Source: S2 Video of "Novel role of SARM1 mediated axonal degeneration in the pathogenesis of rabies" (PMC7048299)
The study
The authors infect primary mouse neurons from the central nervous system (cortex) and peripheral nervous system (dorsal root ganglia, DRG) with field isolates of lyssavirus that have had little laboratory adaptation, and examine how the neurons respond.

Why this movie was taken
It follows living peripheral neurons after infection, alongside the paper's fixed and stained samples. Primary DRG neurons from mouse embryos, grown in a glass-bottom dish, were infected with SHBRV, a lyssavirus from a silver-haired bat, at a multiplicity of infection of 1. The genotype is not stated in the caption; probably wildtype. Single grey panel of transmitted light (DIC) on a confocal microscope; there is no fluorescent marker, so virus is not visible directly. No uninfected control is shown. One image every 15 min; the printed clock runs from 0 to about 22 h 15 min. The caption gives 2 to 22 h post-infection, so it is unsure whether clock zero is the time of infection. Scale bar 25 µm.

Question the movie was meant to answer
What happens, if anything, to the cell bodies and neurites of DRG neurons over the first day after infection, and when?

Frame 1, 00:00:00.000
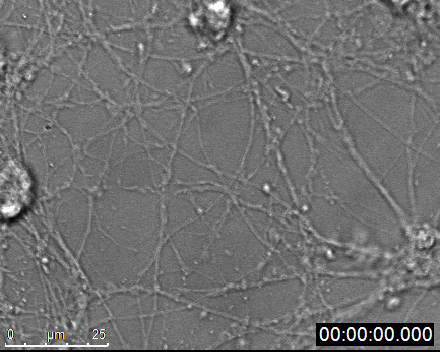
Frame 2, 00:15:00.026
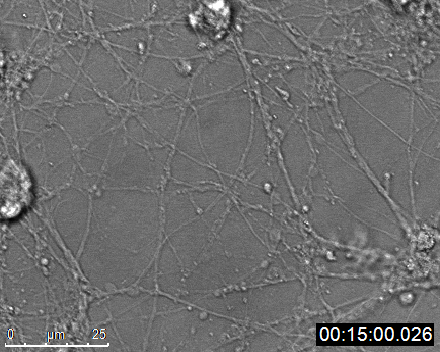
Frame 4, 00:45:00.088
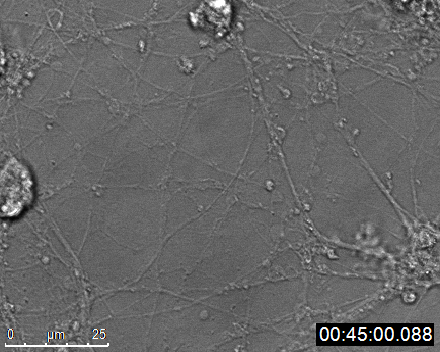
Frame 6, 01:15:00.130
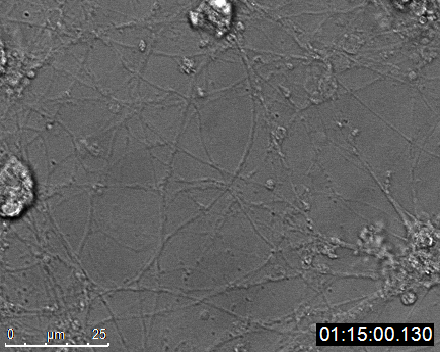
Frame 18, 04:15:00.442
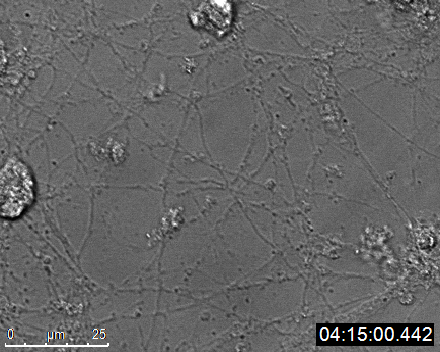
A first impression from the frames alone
The most concentrated bundle loss is in the first 75 min, possibly too early for virus replication. One fascicle is reduced to granules by 1 h 15 and the right-hand one is thinned. If clock zero is about 2 h post-infection, this precedes much viral gene expression and progeny production, which in other rabies-type infections take many hours. Effects of entry, inoculum components, or stress from medium change, temperature, pH or illumination could explain it. The timing therefore weakens a replication-driven account unless the clock starts later than assumed.

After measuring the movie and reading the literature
Two nerve-fibre bundles break within 75 minutes
In one film of bat-lyssavirus-infected sensory neurons, two of the six nerve-fibre bundles followed fall apart within about 75 minutes, while the other four only seem to fade because focus and brightness change, and the film has no uninfected control to say whether the virus is the cause.

No test of cause is possible here: there is no filmed mock, no inactivated-virus dish, no frame before inoculation, no virus marker and no firm clock zero. The one other infected movie does not repeat the event.

Seen: of six bundles followed in one movie, two break by 75 min. The central fascicle is a cable for 45 min and granules by 1 h 15. The upper part of the right fascicle opens a gap at 30-60 min; its lower stump thins but persists for hours. A line score that ignores bright/dark polarity halves in both (20.6 to 9.6; 18.4 to 7.8). The central one regains only 55% by 5 h. The right one regains 69%, no less than a bundle that survived, so that break rests on the eye.

The other four bundles fade and reappear. In that hour the background darkens and contrast flips, and field line fraction goes from 0.525 to 0.286, then back to 0.449. Most of the network-wide fading is therefore focus and brightness drift, though the left bundle's return is incomplete. Three of the four break later by eye: the arc at about 3.5 h, a vertical strand at 7.5-9 h, the left bundle at 7-11 h. The fourth was not timed. Loss is staggered, not concentrated at the start.

In the cortical movie no main bundle breaks by 70-80 min, although about a quarter of its line-score fall comes in the first hour and one isolated cell collapses by 30 min. Different cells make it a weak control.

Too early for replication? As a caution, yes. With clock zero at 2 h the breaks come by about 3.3 h post-infection; cut DRG axons need about 4-6 h. Bead-like swellings at frames 1-2 suggest, but do not prove, that trouble preceded the film. Clock zero is uncertain: both clocks run over 2 h longer than the captions' windows.

The paper describes axon loss in this movie but, in what I read, gives no timing. Its mock DRG axons are intact at 24 h and infected ones fragmented (S4A), which argues against ordinary inoculum components but not imaging stress. Figs 2-4, S2, S3 and S5, including the DRG panels 3E-G and S5C, were not opened. Its 24 h comparison stands; the timing only weakens this movie as evidence for replication-driven loss.

I commit to asynchronous degeneration of already weak fascicles plus optical drift (about 55%), trigger unknown. Early virus entry as a novel finding: 0.1. The deciding test is mock and inactivated-virus dishes filmed from before inoculation, focus locked, with an unilluminated field.

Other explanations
Trigger of the two early breaks (none tested):
1. Handling or stage shock (medium, temperature, pH, light), about 35%. For: coincides with early optical drift; a cell collapses early in S1 too. Against: S1 bundles, filmed every 10 min, do not break; loss here goes on for hours.
2. Pre-existing weakness in 7-10 day cultures, about 30%. For: beads at frames 1-2; breaks are local. Against: no pre-infection frames.
3. Virus entry or very early infection, before replication, about 18%. For: infected dish; strong infection-dependent loss at 24 h. Against: no virus marker; 0 of 1 other infected movies repeats it; SHBRV cortical neurites at 16 h are beaded but many bundles intact, another cell type.
4. Neuro-2a inoculum component, about 5%. Against: mock supernatant leaves DRG axons intact at 24 h (Fig 1F), in chambers, not this dish. Virus-induced soluble products are not controlled.
5. Replication-driven loss, about 5% for these two; more plausible for the 3.5-11 h losses, and it recovers if clock zero was late.
6. Focus artefact: rejected for the central fascicle by score and eye, for the right one by eye only; accepted for most of the field-wide fading.
The remainder is unassigned.

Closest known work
NEAREST, opened: PMC7048299 (source): the same neurite loss, scored at 16 h or later. PMC8612704 (passages read): asynchronous fragmentation of cultured mouse DRG axons after cutting, SARM1 active at 1-2 h, fragmentation at 4-6 h; same cell type and asynchrony, different trigger, known time zero. LEFT AS NEW: only that 2 of 6 bundles in this one movie break by 75 min on the clock while others last for hours.
PMC9043327 (passages read): Zika, SARM1-dependent process loss in spinal cord cultures; different virus.
PMC8713068 (passages read): human neurons with Tha rabies virus, RNA at 8, 24, 40 h; at 5 days the authors say calcium results did not come from structural neurite damage. Contrasts; other cells and strain.
PMC11148329 (keyword passages only): rabies glycoprotein and alpha7 nicotinic receptors; nothing returned on axon breakage.
Abstract openings only: PMC5119683 (HIV gp120 impairs axonal transport in DRG neurons); PMC6946540 and PMC7642238 (phototoxic culture media, with fluorescence or blue light).

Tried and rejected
Raw peak brightness along bundles fell almost everywhere in the first hour and would have confirmed the claim; rejected because bundles turn from bright to dark with focus. Replaced by a polarity-insensitive line score, checked on blank areas and on strands plainly visible later. That score cannot tell a line from closely spaced granules and does not separate the right upper break from the left bundle (both return to 69% of start), so break times are by eye. Longitudinal coherence fell in bundles that persisted too. Field line fraction was not used for net loss: it ends at 0.536, above its start, once granules accumulate. Searches for early rabies effects on DRG axons found no matching report; they cover open titles and abstracts only.

